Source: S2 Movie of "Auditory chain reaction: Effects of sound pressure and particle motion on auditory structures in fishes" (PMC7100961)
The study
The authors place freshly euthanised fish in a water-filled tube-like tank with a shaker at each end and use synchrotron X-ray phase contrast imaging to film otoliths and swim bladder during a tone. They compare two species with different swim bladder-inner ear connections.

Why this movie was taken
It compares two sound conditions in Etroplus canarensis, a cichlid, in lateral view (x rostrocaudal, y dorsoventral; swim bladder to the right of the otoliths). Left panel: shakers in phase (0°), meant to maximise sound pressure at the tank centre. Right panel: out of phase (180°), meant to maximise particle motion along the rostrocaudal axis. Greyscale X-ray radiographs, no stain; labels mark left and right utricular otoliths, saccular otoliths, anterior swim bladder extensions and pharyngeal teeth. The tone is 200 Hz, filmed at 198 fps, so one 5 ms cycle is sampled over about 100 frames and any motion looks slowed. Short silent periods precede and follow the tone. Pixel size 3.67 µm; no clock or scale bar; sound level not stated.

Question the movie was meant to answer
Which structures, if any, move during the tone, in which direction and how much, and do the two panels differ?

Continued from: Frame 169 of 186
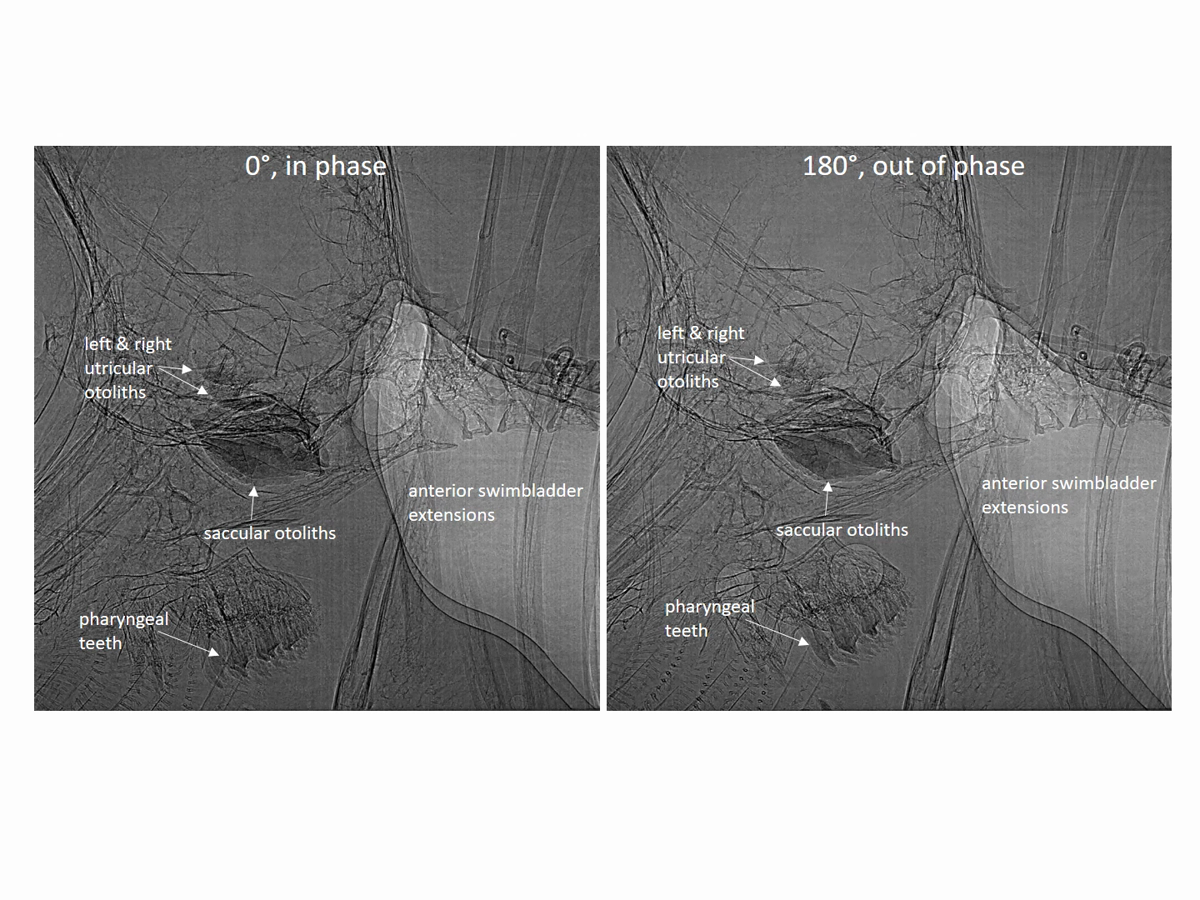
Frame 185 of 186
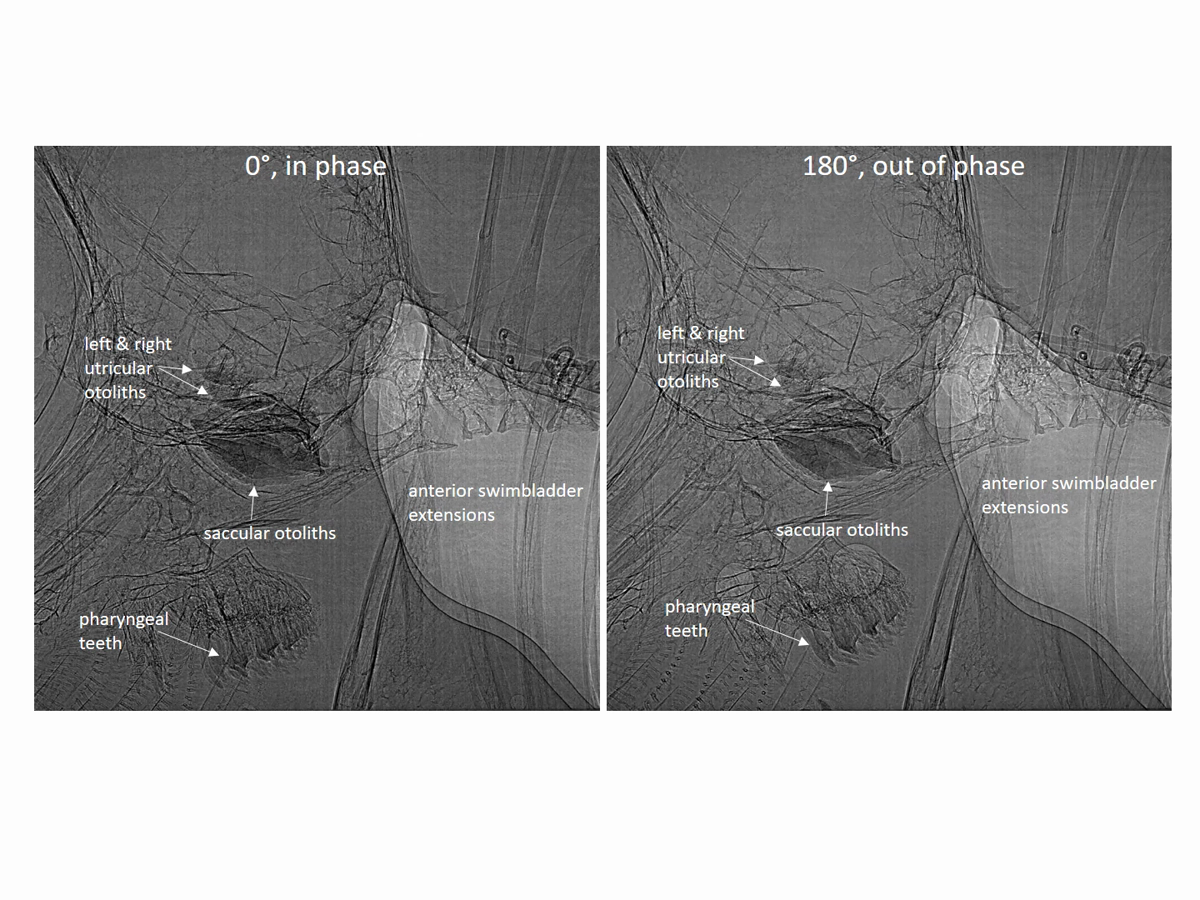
The ear and swim bladder are now still in both conditions, in the closing silence. In phase, the extension fronts and the bladder's ventral wall, which had moved most, hold one position; out of phase, the saccular and utricular otoliths and the skull no longer swing along the rostrocaudal axis. This rest acts as a control: the same structures that moved in every cycle of the tone stop when it stops, so their movement was neither image flicker nor a drift of the tank.

The fish has not returned to its first position. In phase it remains displaced dorsally and out of phase slightly forward, with no recovery over these frames, so the body has probably settled differently in its mount.

Out of phase, both rounded outlines by the pharyngeal teeth look as they did throughout, so they carry no rhythm of their own. Because the fish is dead, all the movement seen was passive mechanics, not hearing.

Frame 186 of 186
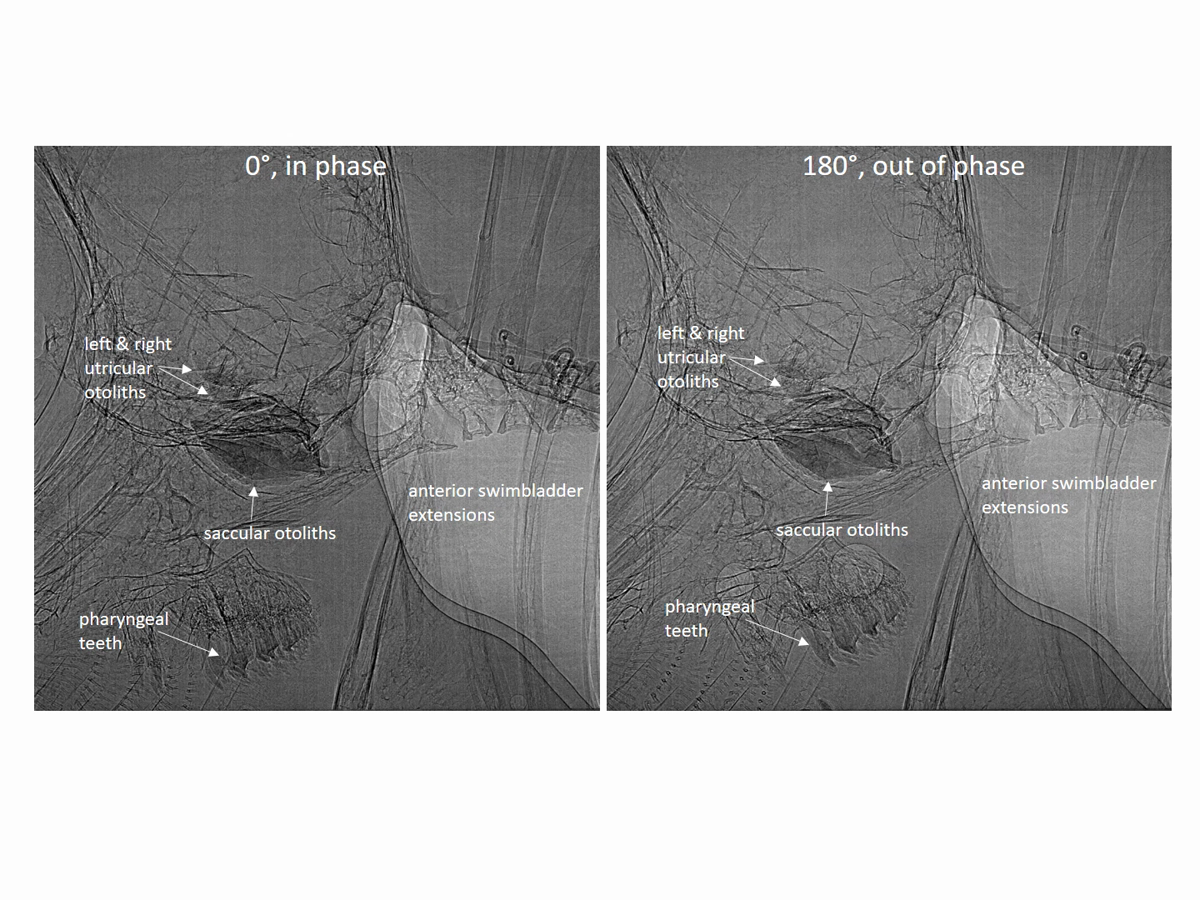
The fish appears to jump back to its starting position in this last step: in phase the head and bladder drop ventrally, and out of phase the head moves slightly backward. This is no biological event. The final frame matches the first frame of the movie far better than it matches the frame before, so the clip has simply returned to its beginning.

The jump is still informative, because it shows the lasting shift left by the tone in a single step. In phase, the whole head lies roughly 10 to 15 µm more dorsal at the end than at the start; out of phase, it lies about 3 µm more rostral. Both are larger than the stillness of the silent periods would allow, and both involve bone and soft tissue together.

The response to the tone must therefore be read from the frames between the silent periods, where the bladder pulsed and the otoliths moved against the skull in phase, and the head swung as a block out of phase.

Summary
The tone moves the fish in both conditions, in different ways. Both panels start still. Movement begins near frame 8 out of phase and near frame 13 in phase, and stops near frames 159 and 165. One apparent cycle takes about 15 frames, so the movie shows roughly one in six or seven recorded images. Each condition runs for just under ten apparent cycles, about 5 s of tone. In phase, the swim bladder's ventral wall moves dorsally as the skull and vertebrae move ventrally, so the tissue alternately closes on the gas and opens again, as expected if sound pressure makes the gas pulsate. The extension fronts and the otoliths move relative to the skull. Out of phase, the head swings along the rostrocaudal axis almost as one block, as expected of particle motion. The in-phase fish also creeps dorsally and does not return. The last frame only returns to the first. The fish is dead, so only passive mechanics are tested.

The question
The movie answers the question: all labelled structures move during the tone, and the panels differ in direction and in relative motion. Sizes below are peak to peak and assume each panel shows the full detector width; the ratios do not depend on that. In phase, the skull moves about 5 to 6 µm dorsoventrally, the bladder's ventral wall roughly 18 µm obliquely across its surface, and the lower front of the extensions about 16 µm rostrocaudally. The utricular otoliths swing obliquely by about 9 µm relative to the skull. The saccular otoliths move about 4 to 5 µm, mainly dorsoventrally, about a tenth of a cycle behind the bone above them. Out of phase, skull, saccular otoliths, extensions and bladder wall all move about 4 to 5 µm rostrocaudally and nearly in step; any saccular lag is below about 1 µm and the bladder does not pulse. Motion within the ear is therefore larger in the pressure condition, although the saccular otoliths' total travel is similar in both. This lateral view cannot show movement toward or away from the midline, and overlapping left and right structures make the sizes approximate. Transmission through the extensions is plausible but not demonstrated.

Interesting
1. In phase, the extension fronts move forward while the bladder's ventral wall moves inward, so the bladder does not expand equally in all directions. The extensions may be pushed forward as the main chamber is squeezed, or the wall may bend about its attachment to the skull. I am confident of the opposition, not of its cause. Time-resolved tomography of the gas volume would test it.

2. The utricular otoliths move more against the skull in phase than the saccular otoliths do. In *Etroplus maculatus*, a pad of the extension lies close to a recess behind the utricle (PMC3720219), which might explain it. I am fairly sure of the difference and unsure of the cause. Emptying the bladder and repeating the in-phase tone should abolish it if the bladder is responsible.

3. Two rounded outlines near the pharyngeal teeth, probably gas bubbles, appear only out of phase, where the pharyngeal jaw also sits farther back and slightly higher relative to the saccular otoliths. Gas may have entered the pharynx and the jaw shifted between recordings. The larger bubble shows no clear pulsation, as expected at low pressure. I am sure of the difference between panels, not of its cause. Repeating both conditions in alternating order would show whether it affects the comparison.

